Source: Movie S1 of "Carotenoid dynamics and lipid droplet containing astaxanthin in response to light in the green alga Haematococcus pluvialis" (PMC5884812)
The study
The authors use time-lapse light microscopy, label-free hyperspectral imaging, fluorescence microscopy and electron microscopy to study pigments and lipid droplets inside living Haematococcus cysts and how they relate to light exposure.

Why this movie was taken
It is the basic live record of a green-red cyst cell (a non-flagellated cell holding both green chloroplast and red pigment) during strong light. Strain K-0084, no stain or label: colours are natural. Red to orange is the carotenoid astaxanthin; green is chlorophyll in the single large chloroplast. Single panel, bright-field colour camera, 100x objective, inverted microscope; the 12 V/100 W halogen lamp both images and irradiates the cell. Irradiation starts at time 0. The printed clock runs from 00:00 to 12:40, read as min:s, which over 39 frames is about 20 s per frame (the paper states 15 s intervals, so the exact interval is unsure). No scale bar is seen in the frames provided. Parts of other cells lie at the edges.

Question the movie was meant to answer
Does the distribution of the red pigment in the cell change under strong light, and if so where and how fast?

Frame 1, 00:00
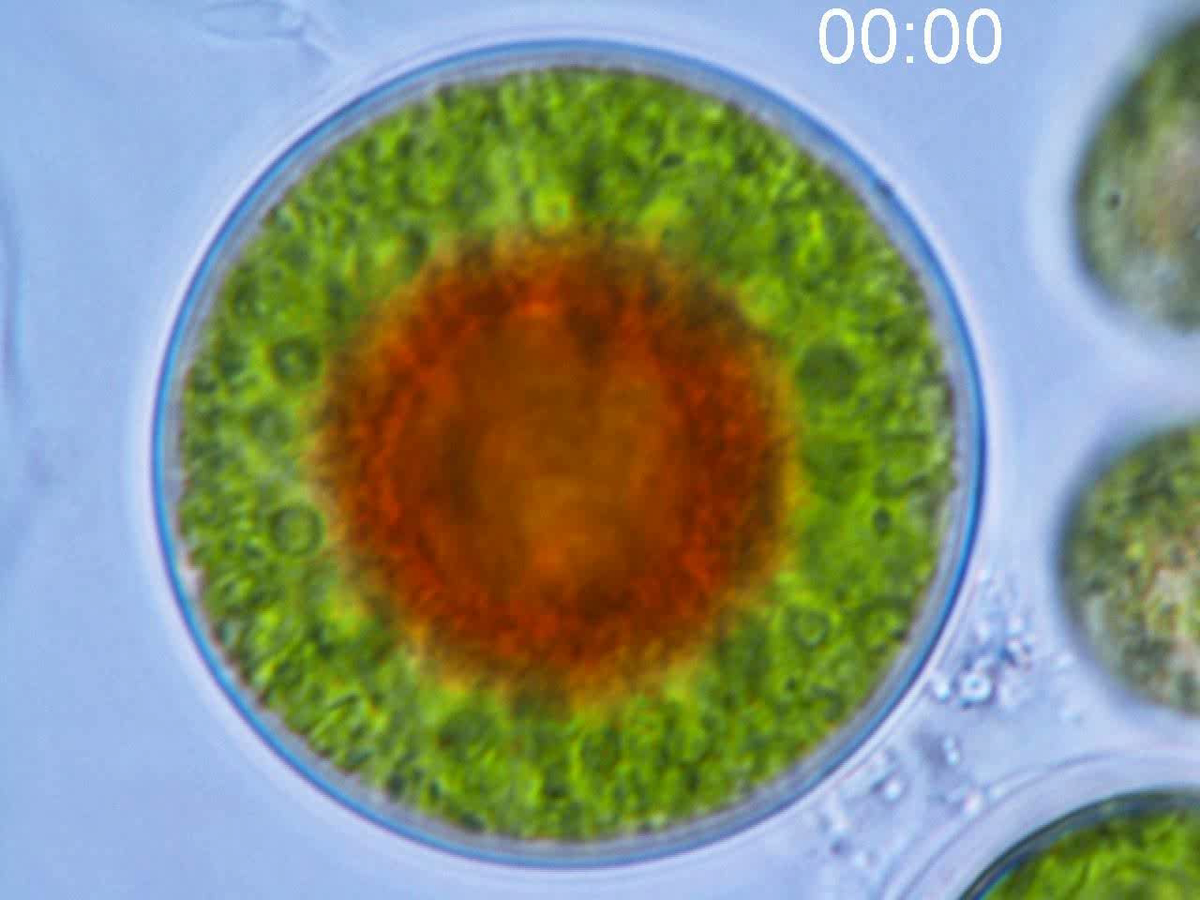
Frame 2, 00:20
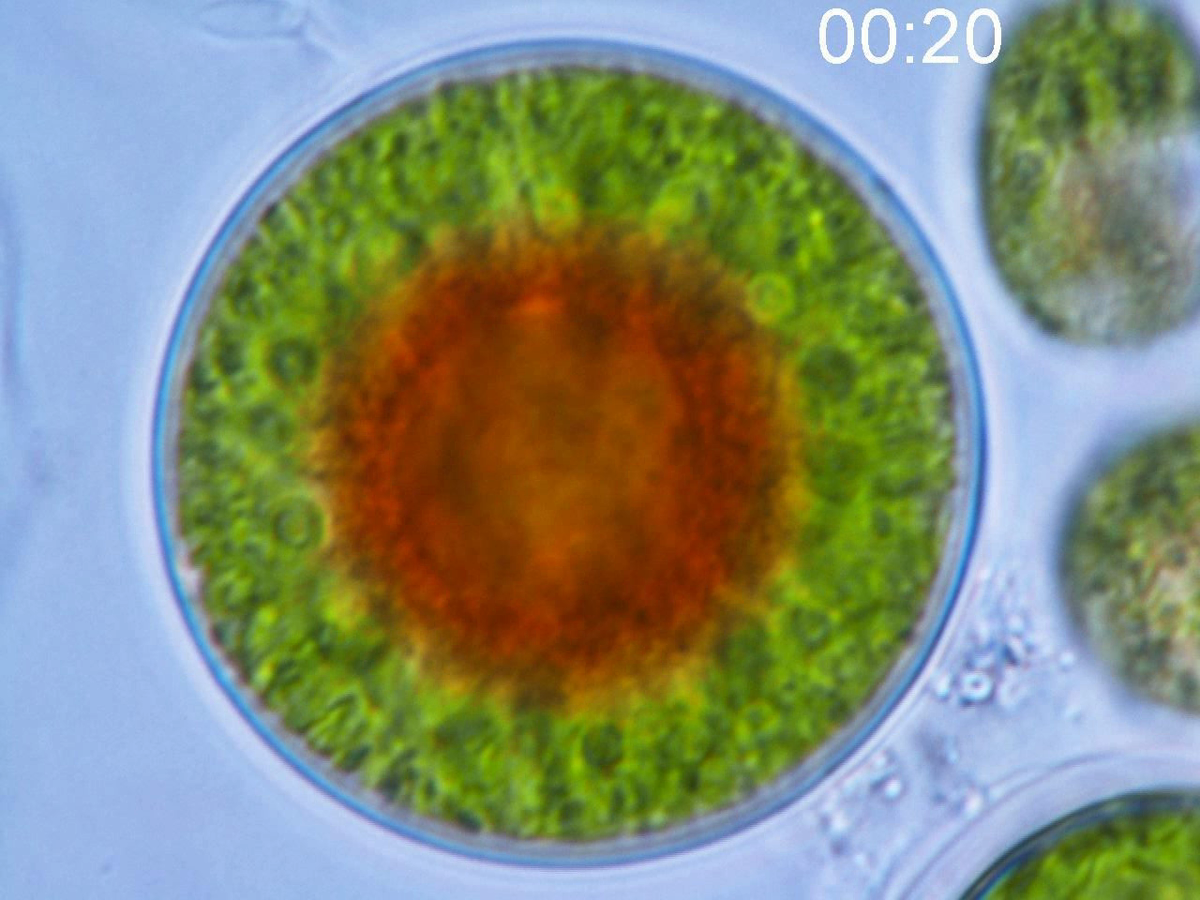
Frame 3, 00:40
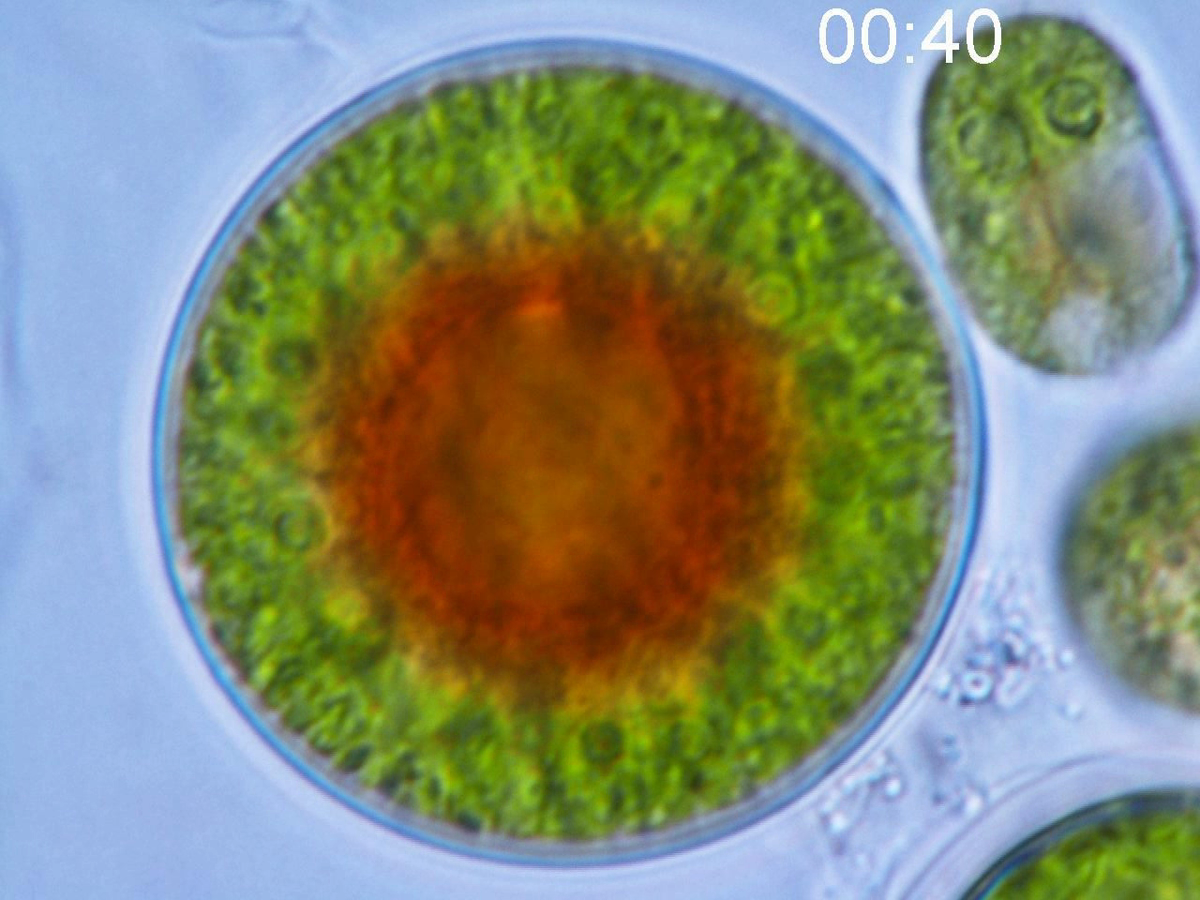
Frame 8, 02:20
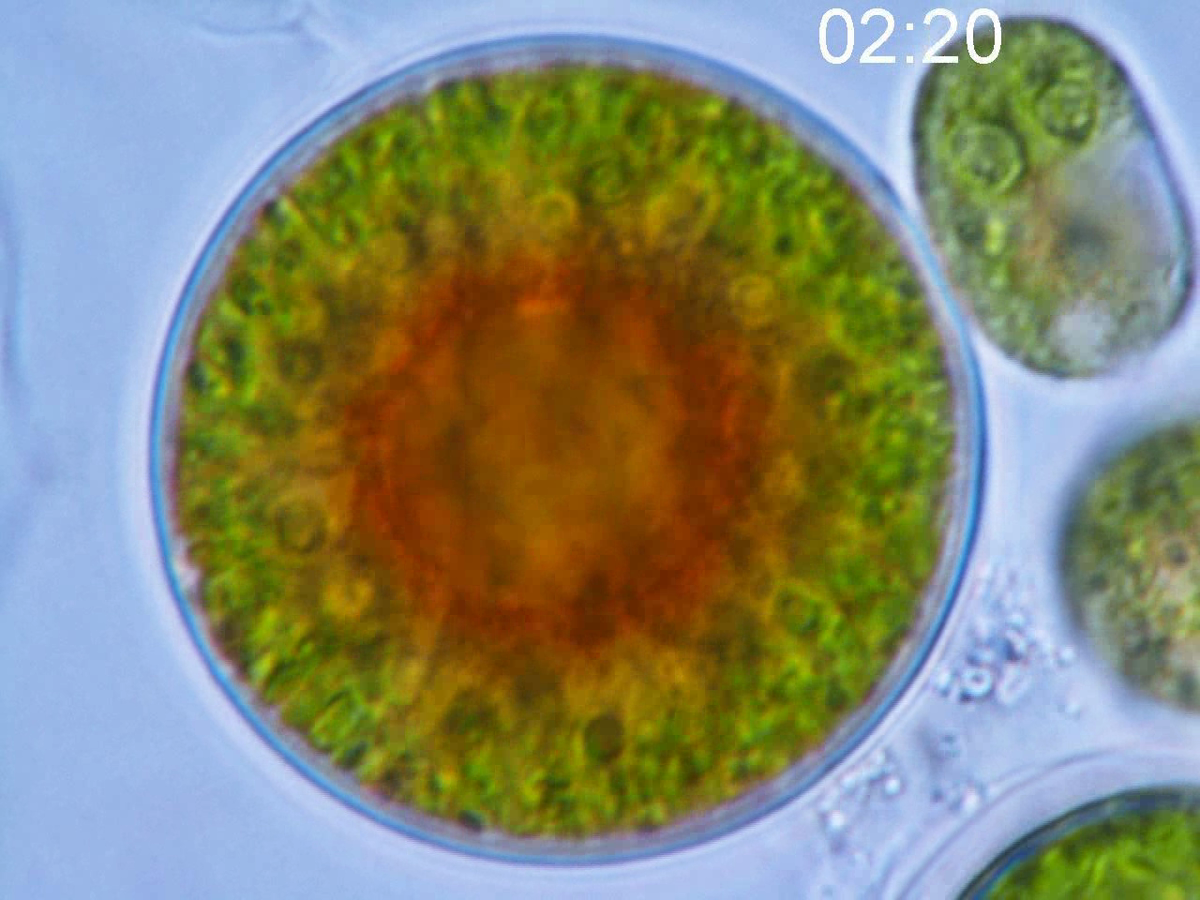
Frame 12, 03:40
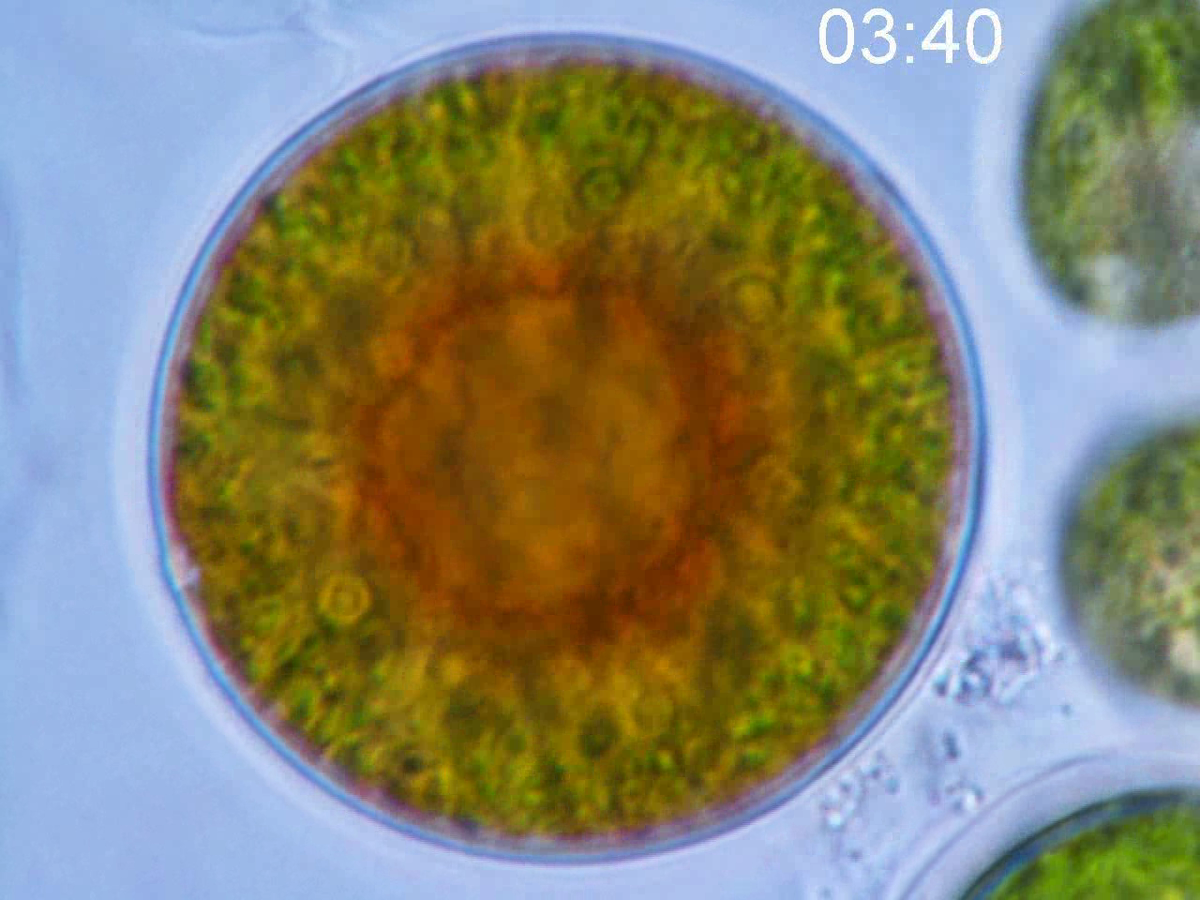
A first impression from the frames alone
Cortical pigment strengthens before the bulk front arrives. Seen: reddish flecks along the protoplast edge are clear by about 02:00-02:20 and join up from about 03:00, while green chloroplast still lies between them and the amber front. A single spreading front would reach the edge last. Inference: the cell may have two routes, such as fast radial channels or a path over the upper and lower surfaces plus slower filling between lobes, or the cortex may hold its own small pool that becomes concentrated. A faint dark fringe at 00:00 leaves a pre-existing pool possible.

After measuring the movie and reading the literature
Red cell edge appears, but not clearly first
In the one algal cell filmed, strong light does turn the edge red, but once its starting tint is allowed for it gains colour within one frame of the green zone just inside it, so the movie does not show that pigment reaches the edge first.

This movie follows one responding cell, so a second irradiated cell and z-resolved imaging, which the claim needs, are missing. Movie S2 films only the dark return.

When strong light falls on a green-red Haematococcus cyst, the red carotenoid astaxanthin spreads from the centre. The first reader saw the edge turn reddish while green lay inside it and suggested a second route or a separate cortical pool.

The flecks are there, growing from about frames 6-8 with green patches still inside. By a fixed redness threshold the edge is well ahead. But it begins less green than the chloroplast beneath, so it crosses any fixed threshold sooner.

Measured as gain from its own baseline, the main front moves outward in order, at 51, 71 and 90 s, which shows the measure works. The outer 60 pixels then redden almost together. The edge leads by 7-11 s, less than one frame, and is later when scaled to its final gain. From frame 6 onward it has no lead in colour index or green absorbance.

One result goes the other way. Between frames 2 and 5, before any refocus, the edge gains slightly more in the colour index than the zone inside it, in 14-15 of 20 sectors, with intervals excluding zero. Green absorbance does not clearly agree. Three neighbours without visible red spread served as controls. Drift or focus changed their edges by as much or more in two of three, strongly in only one; over frames 2-5 that one drifted the opposite way. The small early excess is therefore unexplained but close to the limits of the recording. No neighbour shows the sustained rise of the main cell, so edge reddening itself is real.

Edge gain also follows the layer directly beneath at the same angle and survives a rotation test (p = 0.03, the minimum possible), but this weakens when frame 6 is the baseline. It suits local radial supply and does not prove it.

The paper already shows the layer under the wall, droplets in chloroplast gaps and surface astaxanthin after light. Its Fig. 1C plots the edge as lagging, the reverse of the claim. Its maps show a time-0 outline in both astaxanthin and chlorophyll, as a fringe would, while Table S1 lists a few droplets near the wall before light, although the text says none.

Best reading: the edge and outer zone fill together within the time resolution, and the edge stands out through its starting tint. Cause of that tint, and the route of pigment, remain untested here.

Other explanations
(a) Early delivery through a few radial gaps. For: the frame 2-5 excess; spokes in polar maps; rim gain follows the layer beneath at the same angle (r 0.55 with 16-25, 0.56 with 26-40 at frame 8; rotation p 0.03, the smallest this test can give); gaps in Figs 6, 7, S1, S3. Against: with frame 6 as baseline the correlations drop to 0.20 and 0.41 at frame 8 (p 0.12, 0.03) and vanish beyond 40 px; adjacent bins share blur; the rim leads by less than one frame. About 18%. (b) A pre-existing cortical pool that concentrates. For: Table S1 gives 4 droplets near the wall before light, 19 after; a droplet label near the wall in Fig. S2A; outline at time 0 in Fig. 3. Against: the text says none before light; chlorophyll maps have a similar ring. About 7%; not excluded. (c) Over upper and lower surfaces: untested in a single focal plane. About 5%. (d) Edge reddening wholly optical: rejected, no sustained rise in the lower-right and upper-right neighbours, and surface astaxanthin is seen in Fig. 5 after light.

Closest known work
Nearest, opened: PMC5884812 (source): same movie, subwall layer, passage through chloroplast gaps; it plots the edge as lagging. PMC3543331 (keyword passages opened): 3D electron microscopy of encystment, astaxanthin central in green coccoid cells and throughout cysts; no minutes-scale light response in those passages. PMC3167842 (keyword passages opened): static Raman maps, more astaxanthin at the periphery of red aplanospores. Peled et al. (source reference 33), first report of rapid light-driven spreading: not found in my PMC searches, known only through the source's summary. Left as new: at most a sub-frame early edge excess in one cell, not established.

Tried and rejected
Absolute redness threshold: misleading because of the starting offset. Wall-based registration: the sub-frame rim excess persists, shift at most 1.5 px. Chord path-length correction: not used, as baseline chlorophyll OD rises only from 0.164 (rim) to 0.203 (41-60), unlike a parallel-ray model. Rotation null: completed after an indexing failure; it supports local coupling of edge and the layer beneath from the frame 2-3 baseline but weakly from frame 6. My first statement that focus alone could account for the lead was too strong: it rested on one neighbour, and the early excess predates the refocus.

